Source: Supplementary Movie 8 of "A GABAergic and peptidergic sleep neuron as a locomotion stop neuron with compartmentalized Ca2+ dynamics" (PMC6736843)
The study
The authors use optogenetics, genetics and calcium imaging in adult C. elegans to ask whether RIS, a single GABAergic and peptidergic neuron known for its role in sleep, has other functions in moving animals.

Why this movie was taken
It gives close-up examples of RIS calcium in freely moving worms on agar pads, with no light stimulation of the neuron. RIS expresses the calcium sensor GCaMP6s (brighter when calcium rises), shown in false colour: dark blue/purple is low, orange to white is high; the printed colour bar runs from 436 to 545, units not given. RIS has a cell body, one process that runs forward and wraps around the pharynx in the nerve ring, and a short side branch. Gut fluorescence is not RIS signal. A motorised stage follows a red marker in the pharyngeal bulb (not shown), so the head stays in view while the neuron's image turns. There are two parts, A (a reversal) and B (a stop without a subsequent reversal); a title card is labelled S7A, apparently an older number. Camera exposure was 30 ms; playback speed and scale bar are not given.

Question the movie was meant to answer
Where along RIS does calcium change, if at all, and does this differ between the two behaviours?

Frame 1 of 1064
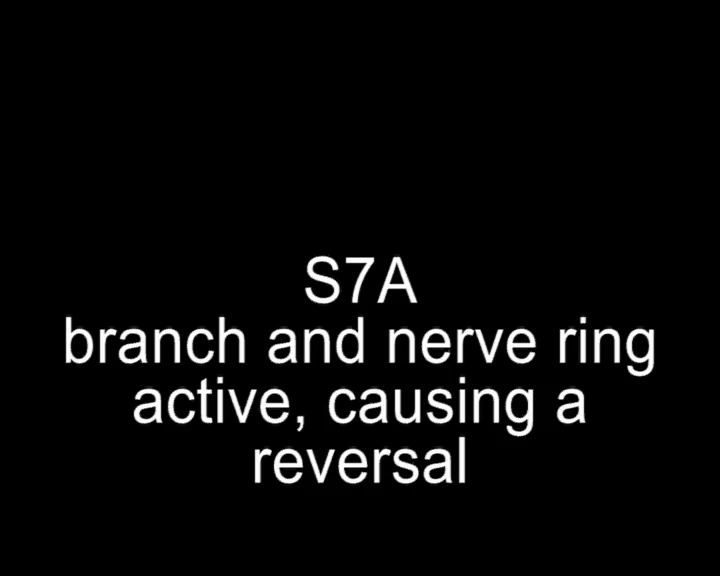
RIS is a single interneuron in the worm's head that releases GABA and neuropeptides such as FLP-11. It is best known from other work for quieting the animal during sleep. Its cell body lies ventrally, close to the pharynx, and sends one process forward into the nerve ring, where head circuits exchange signals, plus a short side branch. In C. elegans, neurites often both receive and release transmitter, and calcium can rise in one stretch without spreading through the whole cell. RIS could therefore use different compartments for different outputs, for instance slowing the body in one and permitting backward movement in another. GCaMP6s tests this by brightening where calcium enters, although its slow decay will blur the end of each event.

No neuron is visible yet, so RIS's resting calcium and the worm's movement are still unknown. This title card gives only the authors' reading of part A: branch and nerve ring active, "causing a reversal". Because RIS is not stimulated here, the recording can show whether calcium rises before, with or after the reversal, but timing alone cannot prove cause. The useful comparison will be branch against ring process against cell body, within the same worm.

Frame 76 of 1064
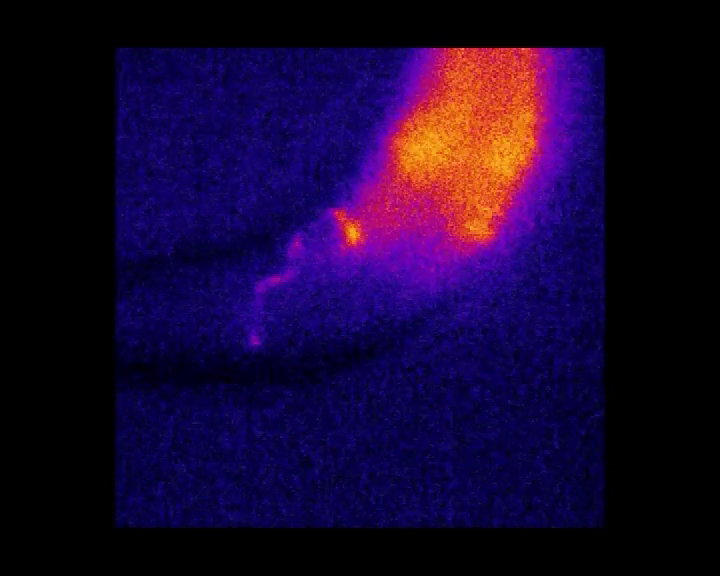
RIS comes into view with its neurites only weakly fluorescent, so this is probably near its resting state, although a single view cannot establish a baseline. The cell body is the brightest part of the neuron and lies just ahead of the much larger gut glow. From it the thin process runs forward, then turns across the head where it enters the nerve ring, ending in a small spot that is probably the ring process seen partly end-on. A faint swelling along the way may be the side branch, but its identity is uncertain.

The brighter cell body need not mean higher calcium there: it holds more GCaMP6s in a thicker volume than a neurite does, and nearby gut light adds to it. Activity therefore has to be judged by each compartment's change over time. Neither a calcium rise nor the direction of crawling can be read yet.

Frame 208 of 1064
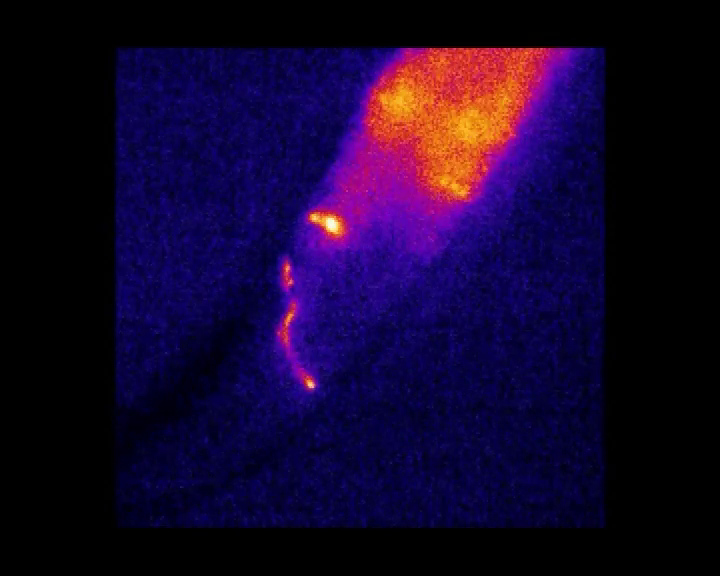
RIS appears to become active here, with calcium rising in both its neurites and its cell body. The cell body brightens first, while the process is still faint. The neurites then light up strongly along their whole visible length, from the stretch nearest the cell body to the presumed ring end, and stay bright through the current frame. The gut glow hardly changes, which argues against a general brightness change. Sharper focus on the turning neuron could still add to the increase and to the apparent lead of the cell body. The neurite rise probably reflects synaptic input opening calcium channels, which could promote transmitter or peptide release, but release is not measured.

The worm is probably crawling forward beforehand: the head swings first and the anterior gut makes the same swing about 18 frames later, as a wave running from head to tail would. The head has largely stopped swinging by the time the neurites begin to brighten, and the anterior body then holds nearly the same posture. Neurite calcium therefore accompanies the stop or follows its beginning rather than clearly preceding it. Neurite signal is patchy, but which patch is the side branch remains uncertain.

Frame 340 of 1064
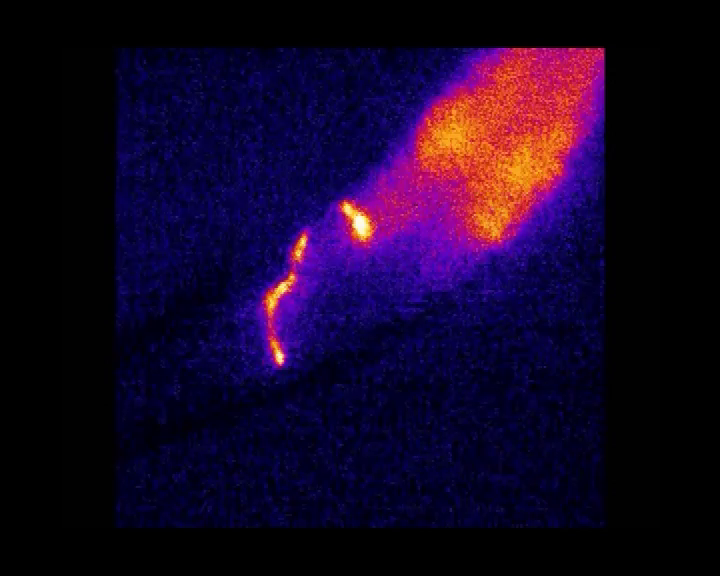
RIS stays active over this interval, but its compartments do not keep step. The bend where the process turns toward the ring and the stretch running to the presumed ring end brighten soon after the previous frame, dim partway, and brighten again by the current one. The patch nearest the cell body dips only briefly and is already bright again while the bend is still weak. The cell body remains bright and the gut changes little. Repeated bouts of synaptic input could top up neurite calcium in this way, with the slow decay of GCaMP6s bridging the gaps, and the patch nearest the cell body may receive its own input. The second rise at the bend is less certain, because RIS also turns and shortens in view, which concentrates its light.

The anterior body keeps almost the same posture until late, then reorients as the neurites brighten again. Faint dark edges ahead of the ring, probably the head outline, swing one way and back meanwhile, so head movement may continue while the body bends little. The pause that followed forward crawling therefore continues, and the late reorientation could mark its end, but no new crawling direction can be read.

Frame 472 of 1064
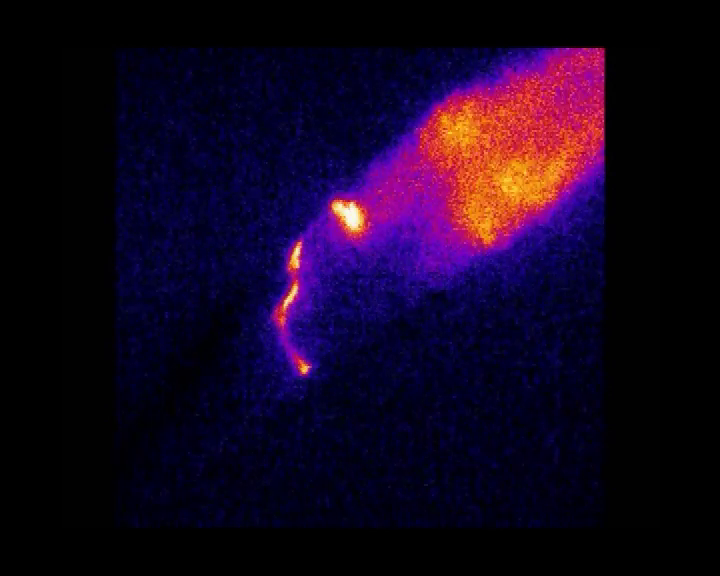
RIS keeps its calcium high for most of this interval while the anterior body barely changes posture, so the reorientation seen just before did not begin sustained bending. The neurites stay bright from the stretch nearest the cell body to the presumed ring end. That fits continuing synaptic drive during a pause in the body wave.

The body then swings quickly to one side and part of the way back, so movement has probably resumed, though whether as a reversal cannot be read. Neurite calcium is still high at the swing. It then falls, most clearly between the bend and the presumed ring end, while patches nearer the cell body stay brighter. The cell body does not dim. Input to the ring process may be ending, and a thin neurite can clear calcium faster than the bulkier cell body. A tilt of the ring out of focus during the swing could exaggerate this difference, but the steady gut glow argues against general dimming.

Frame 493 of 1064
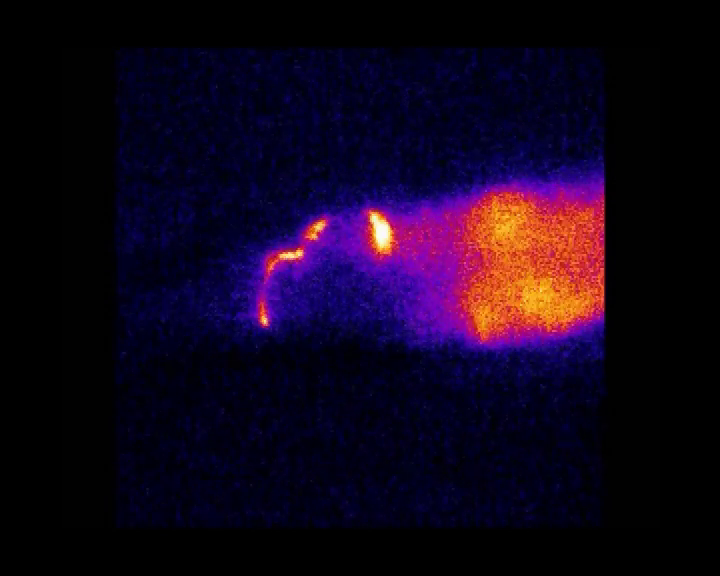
The worm is moving again: its head and anterior gut turn steadily together in one direction, as expected when a bend passes through the front of the body. This supports the earlier inference that the pause ended, but a turning body axis fits forward or backward crawling, so the reversal still cannot be identified.

RIS calcium does not keep falling as movement resumes. The cell body stays bright, and so do the two process patches between it and the bend, while the ring stretch remains weaker except near its presumed end. In the current frame the bend and ring end look slightly brighter, but the gain is small and the neuron is turning, so a new calcium rise is uncertain. The ring's input has probably weakened without ceasing, or GCaMP6s is still reporting the tail of the earlier activity. Either way, elevated RIS calcium can overlap with movement, so it does not simply mark a still body.

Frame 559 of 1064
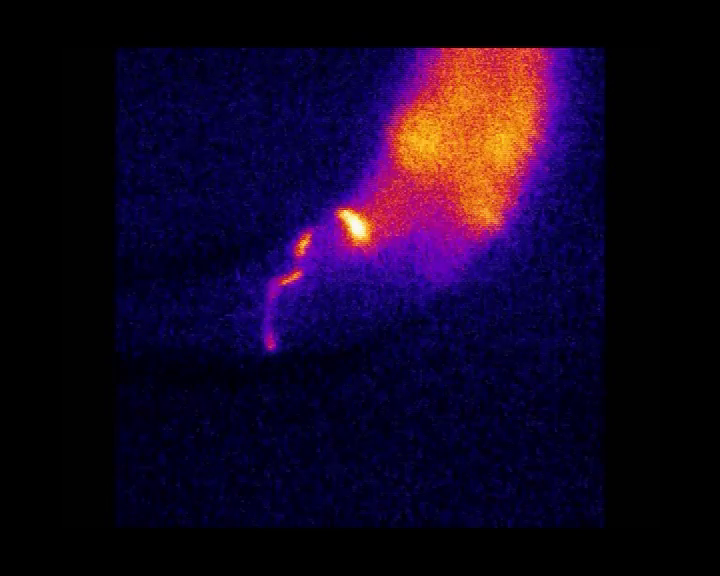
The worm is probably now crawling backward. The rear of the visible body curves first, and the region holding RIS then takes up the angle the gut had shown shortly before. When a worm reverses, its front retraces the path of the parts behind it, whereas in forward crawling, as before the pause, the gut follows the head. This is the first evidence of a reversal, though it rests on body shape because stage tracking hides displacement.

RIS's compartments separate as this happens. The stretch from the bend to the presumed ring end fades steadily, including its end, and the patch just before the bend loses about half its signal. The patch nearest the cell body weakens least and is still far brighter than when RIS first came into view. The small gain suspected at the last note was therefore not the start of a new rise. Synaptic drive to the ring has probably fallen, with GCaMP6s lagging, while the patch nearest the cell body keeps its input longer or clears calcium more slowly. The cell body still looks near the top of the scale, which could hide a modest fall. Calcium was high along the whole process before the apparent reversal, and near the cell body it stayed raised during it, an order consistent with promoting reversal but not proof.

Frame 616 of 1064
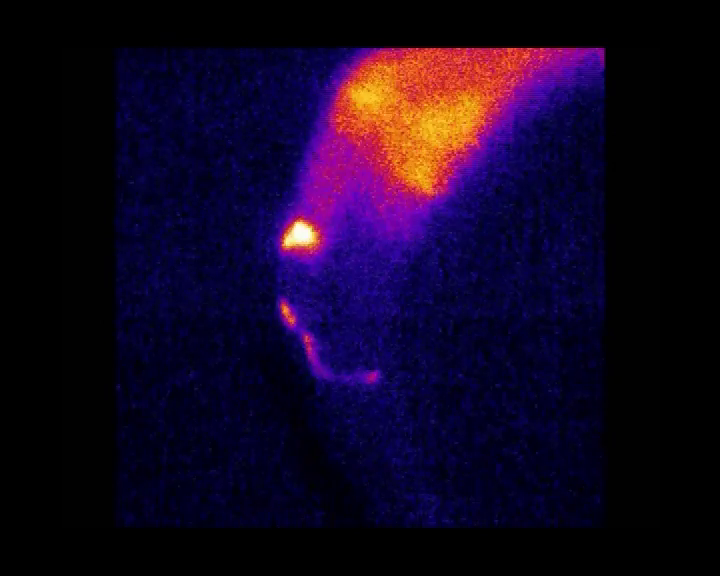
RIS's ring stretch has fallen back close to the level it had when the neuron first came into view, with its end only slightly brighter, and shows no new rise. The two patches nearer the cell body do not fall as far. The one nearest the cell body fades further but still stands clearly above its starting level. Drive to the ring has probably not returned, while residual calcium or weak continuing input keeps that patch raised. The cell body still reads near the top of the scale, so ring, inner patches and cell body are all out of step.

The front of the worm first lines up quickly with the gut, matching the backward retracing suggested earlier. The anterior body then stays nearly straight while the head swings repeatedly away from the side carrying RIS's cell body, probably dorsally, and back. The reversal may therefore have paused or slowed. At the end, the gut bends sharply before the RIS region follows, which again fits backward movement, although a local bend could look similar.

The body's stillness here comes without renewed ring calcium, so posture alone does not predict RIS activity.

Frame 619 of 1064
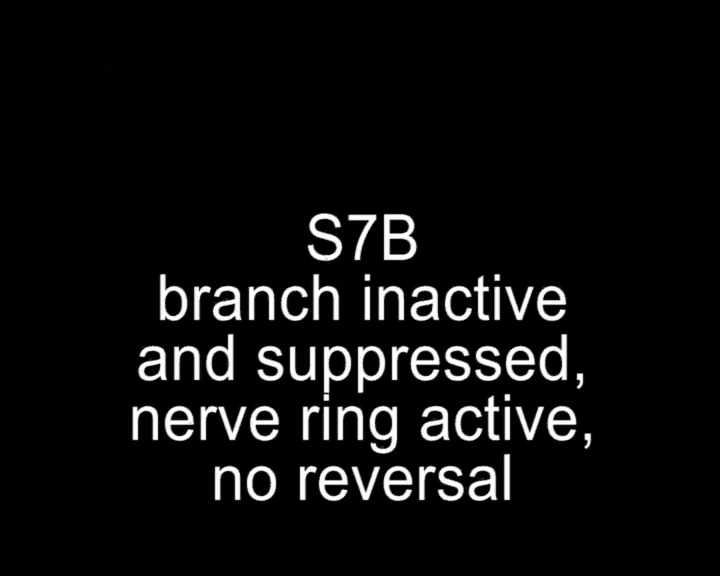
RIS is out of view: part A has ended, and this card gives only the authors' reading of part B, "branch inactive and suppressed, nerve ring active, no reversal". In part A, calcium rose along the whole visible process before the apparent reversal, and the patch nearest the cell body outlasted the ring stretch. That patch lies between cell body and ring, where another recording from this study labels the branch, so it is probably the branch with its junction. Part A then shows a branch that stayed raised into the apparent reversal, but one event cannot show which compartment goes with reversing.

If the authors are right, ring calcium should now rise while the branch stays flat or dims. A flat branch would mean that calcium entering at ring synapses does not spread there. "Suppressed" claims more, a fall below the branch's own starting level, which probably requires inhibitory input or loss of a resting excitatory drive. A dip in a thin neurite could also come from tilt out of focus. Ring activity could then be enough for stopping, with the branch linked to reversal, but one example of each is only a correlation.

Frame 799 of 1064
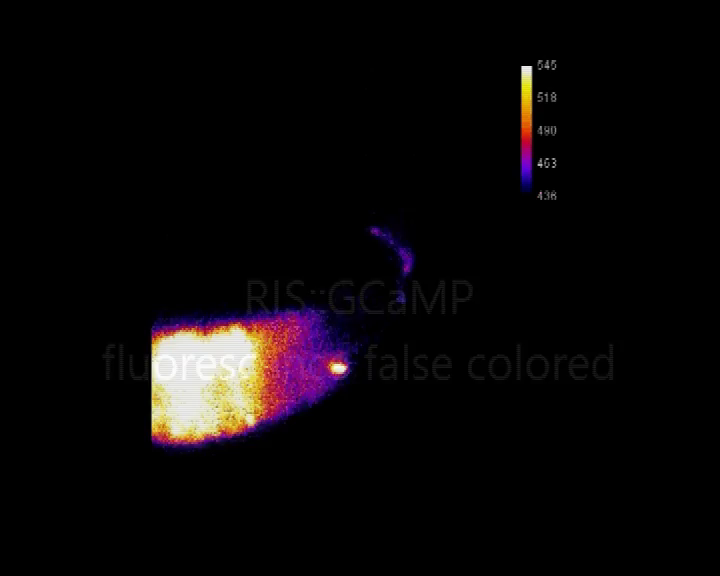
RIS is back in view at the start of part B, probably near rest. The neurites are weakly fluorescent, but part A was shown without a colour bar and with the gut below the top of its scale, so brightness cannot be compared between the parts, and one view cannot set a baseline. The cell body is bright at the front edge of the gut glow. Ahead of it, an arc across the head is probably the ring process, slightly brighter at its curve and its far end. The stretch joining it to the cell body is almost invisible, so this part of the neurite has low calcium, little GCaMP6s or poor focus.

This matters for the claim of suppression. A branch can only be seen to dim if it starts above the display's lower limit, and no branch is secure here; the small spot at the near end of the arc is one candidate. The bright cell body is similarly close to the upper limit, which could hide a rise. The ring arc has the most room to report activation. Neither a calcium change nor movement can be read yet.

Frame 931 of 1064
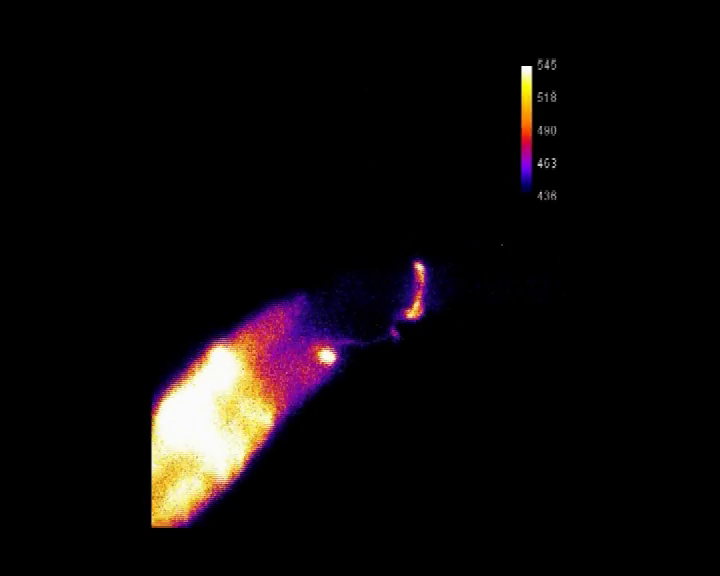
RIS has just switched on in the nerve ring, as the worm's crawling rhythm appears to slow. Until shortly before the current frame, the worm crawled forward: the head swung first and the gut took up its angle about 8 frames later, through about one full cycle. RIS's ring process stayed dim throughout, so bending alone does not raise its calcium. The bending then slows for longer than at the earlier ends of a swing, and the ring brightens about threefold on the display along its length within a few frames of that slowing. Because the slow phase begins at the end of a swing, a true stop is hard to separate from a lengthened turn.

Synaptic input probably drives calcium entry locally in the ring. Foreshortening is unlikely to explain the rise, because the ring stayed dim in a similar view earlier.

The spot between ring and cell body, the best branch candidate, also brightens, gaining roughly 40% as much signal as the ring. The gap between spot and ring stays dark, so this is not simply glow from the ring, though sharper focus could contribute. The connecting process gains little. Activity is therefore strongest in the ring, unlike part A's broad rise, but the branch is not silent at this onset and shows no suppression. The cell body remains near the display's limit.

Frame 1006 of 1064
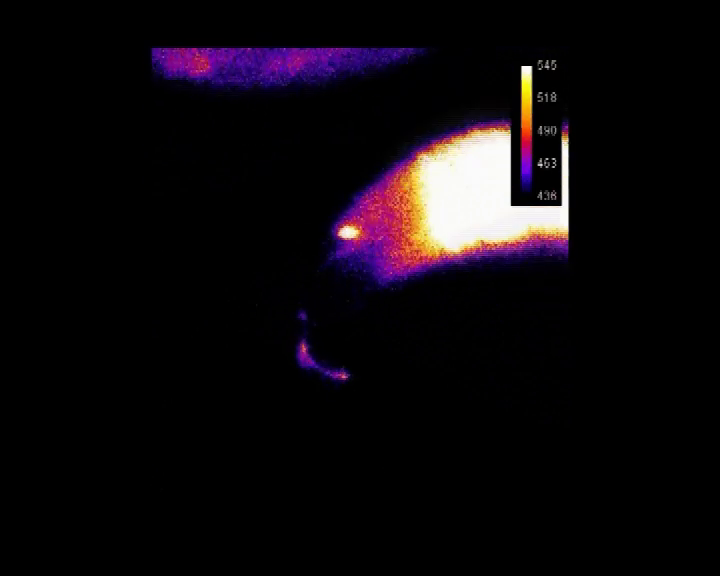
RIS's ring activity fades as the worm crawls forward through a deep bend toward the side carrying its cell body, probably ventral. The head leads and the gut successively takes up its angle, the opposite of part A's retracing, so no reversal is evident. The head nearly doubles back, and the band of tissue that comes into view is probably the worm's own rear body. The slowing inferred earlier was therefore brief or only partial; turning is already under way while the ring is still bright.

Ring calcium falls in steps, staying above its resting glow through the turn and weakening again by the end, when the head bends the other way. Gut glow does not dim, arguing against general dimming, though tilt could add to the loss. Synaptic drive has probably waned, with GCaMP6s lagging.

The branch candidate, which shows as a short spur off the main process early in the turn, brightens a little further and then drops back to its starting level within about 20 frames, while the ring is still about twice as bright as before. This is the reverse of part A, where the patch nearest the cell body outlasted the ring. A quick loss of input, or active inhibition, could shorten the branch signal. It does not fall clearly below its starting level, leaving "suppressed" unsupported by eye.

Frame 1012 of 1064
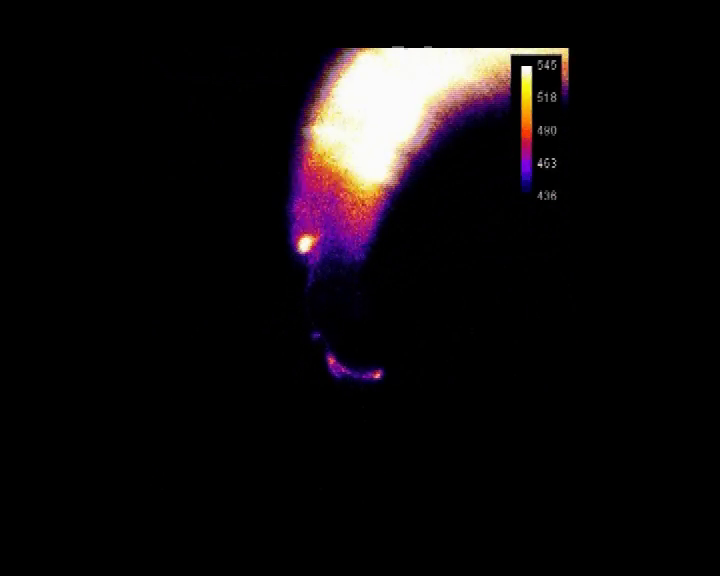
The worm keeps crawling forward, carrying the new bend back along its body. The gut swings round to the angle that the line from RIS's cell body to the ring held at the last note, so the rear again follows the head and no reversal is evident. The cell body lies on the outside of this curve, making it probably a dorsal bend, and the band taken for the worm's own rear body leaves view as the front unfolds from the earlier deep turn.

RIS's ring calcium shows no clear further fall and is still somewhat above rest. Both ends remain brighter than the middle, as they already were before the ring switched on, so this pattern probably reflects more sensor or a process seen end-on rather than local activity. The connecting process becomes traceable from the cell body toward the branch candidate, probably because it has turned into better view. The candidate stays weak without clearly dimming, so suppression remains unsupported.

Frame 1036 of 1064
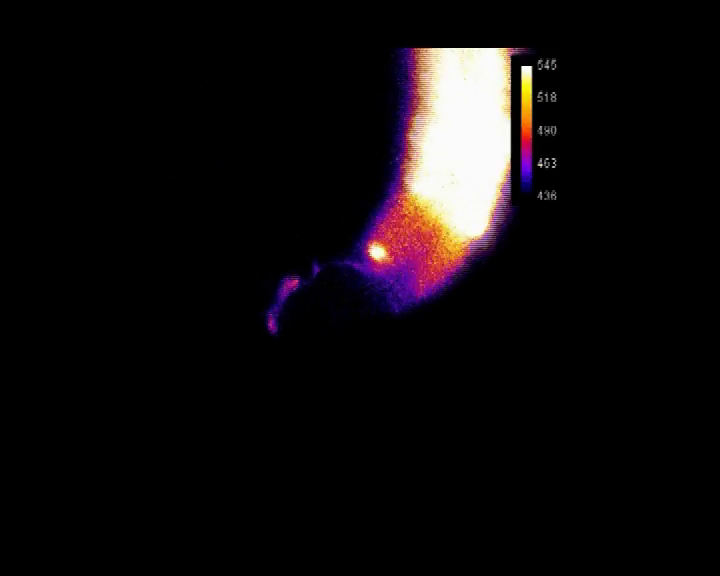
The worm continues its forward undulation into the next bend, with the ring region swinging first toward the side carrying RIS's cell body, probably ventral. The region around the cell body follows, and the gut begins to curve last. This head-to-tail order means still no reversal, and the swing is fastest toward the end as the head muscles on that side probably contract.

RIS shows no new calcium rise with this bend. Its ring process fades to about the level it had in similar postures before it switched on, so the ring event has probably ended by the current frame, although motion blur makes the exact time uncertain. Bending in this direction evidently does not by itself reactivate the ring.

The branch candidate again appears in profile as a short spur on the ventral side of the main process, the place and shape of the branch labelled in another recording from this study. It stays weak without a clear fall, so an inactive branch fits this view, while suppression remains unshown.

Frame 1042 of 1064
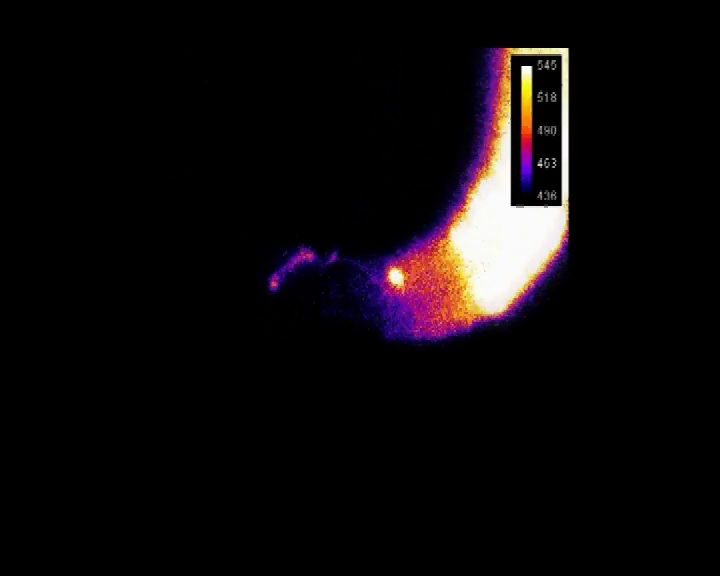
The worm carries its ventral bend further back while continuing its forward undulation. The gut now curves strongly toward the side bearing RIS's cell body and takes up roughly the angle that the region just behind the cell body held at the last note. The ring region has kept turning the same way, so the ventral muscles are probably contracting progressively further back. This head-to-tail spread again argues against a reversal, and the turn is as fast as in earlier bends, so the worm is not pausing.

RIS's ring calcium stays at about the level of the last note, close to rest, with its far end still brightest. A deeper ventral bend brings no new rise, so RIS is not driven by this phase of the undulation. The spur stays on the ventral side of the process as the neuron turns, supporting a real branch. It is weak but no dimmer than before, so these frames still show inactivity rather than suppression.

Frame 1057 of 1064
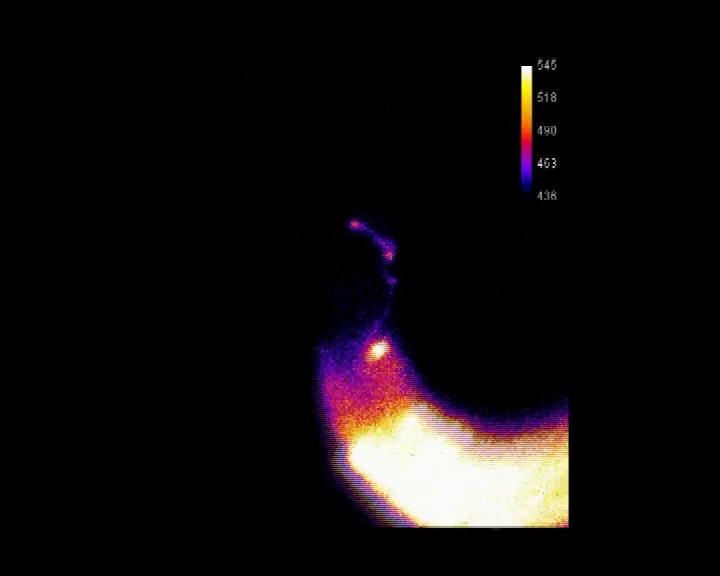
The worm continues crawling forward and its ventral bend travels further back. The ring region and gut turn steadily together toward the side carrying RIS's cell body. By the current frame, the visible gut has nearly taken the heading that the line from RIS's cell body to the ring had at the last note. The rear still follows the head, so no reversal is evident.

RIS is not reactivated by this strong bend. Its ring process remains visible with brighter ends, as it did at rest before the event, and is about as bright as it was then, so little residual calcium need be left. The connecting process is now traceable up to the ring, probably through better focus or orientation, since it gains little brightness. The spur flickers as it turns but shows no lasting fall, so the branch still looks inactive rather than clearly suppressed.

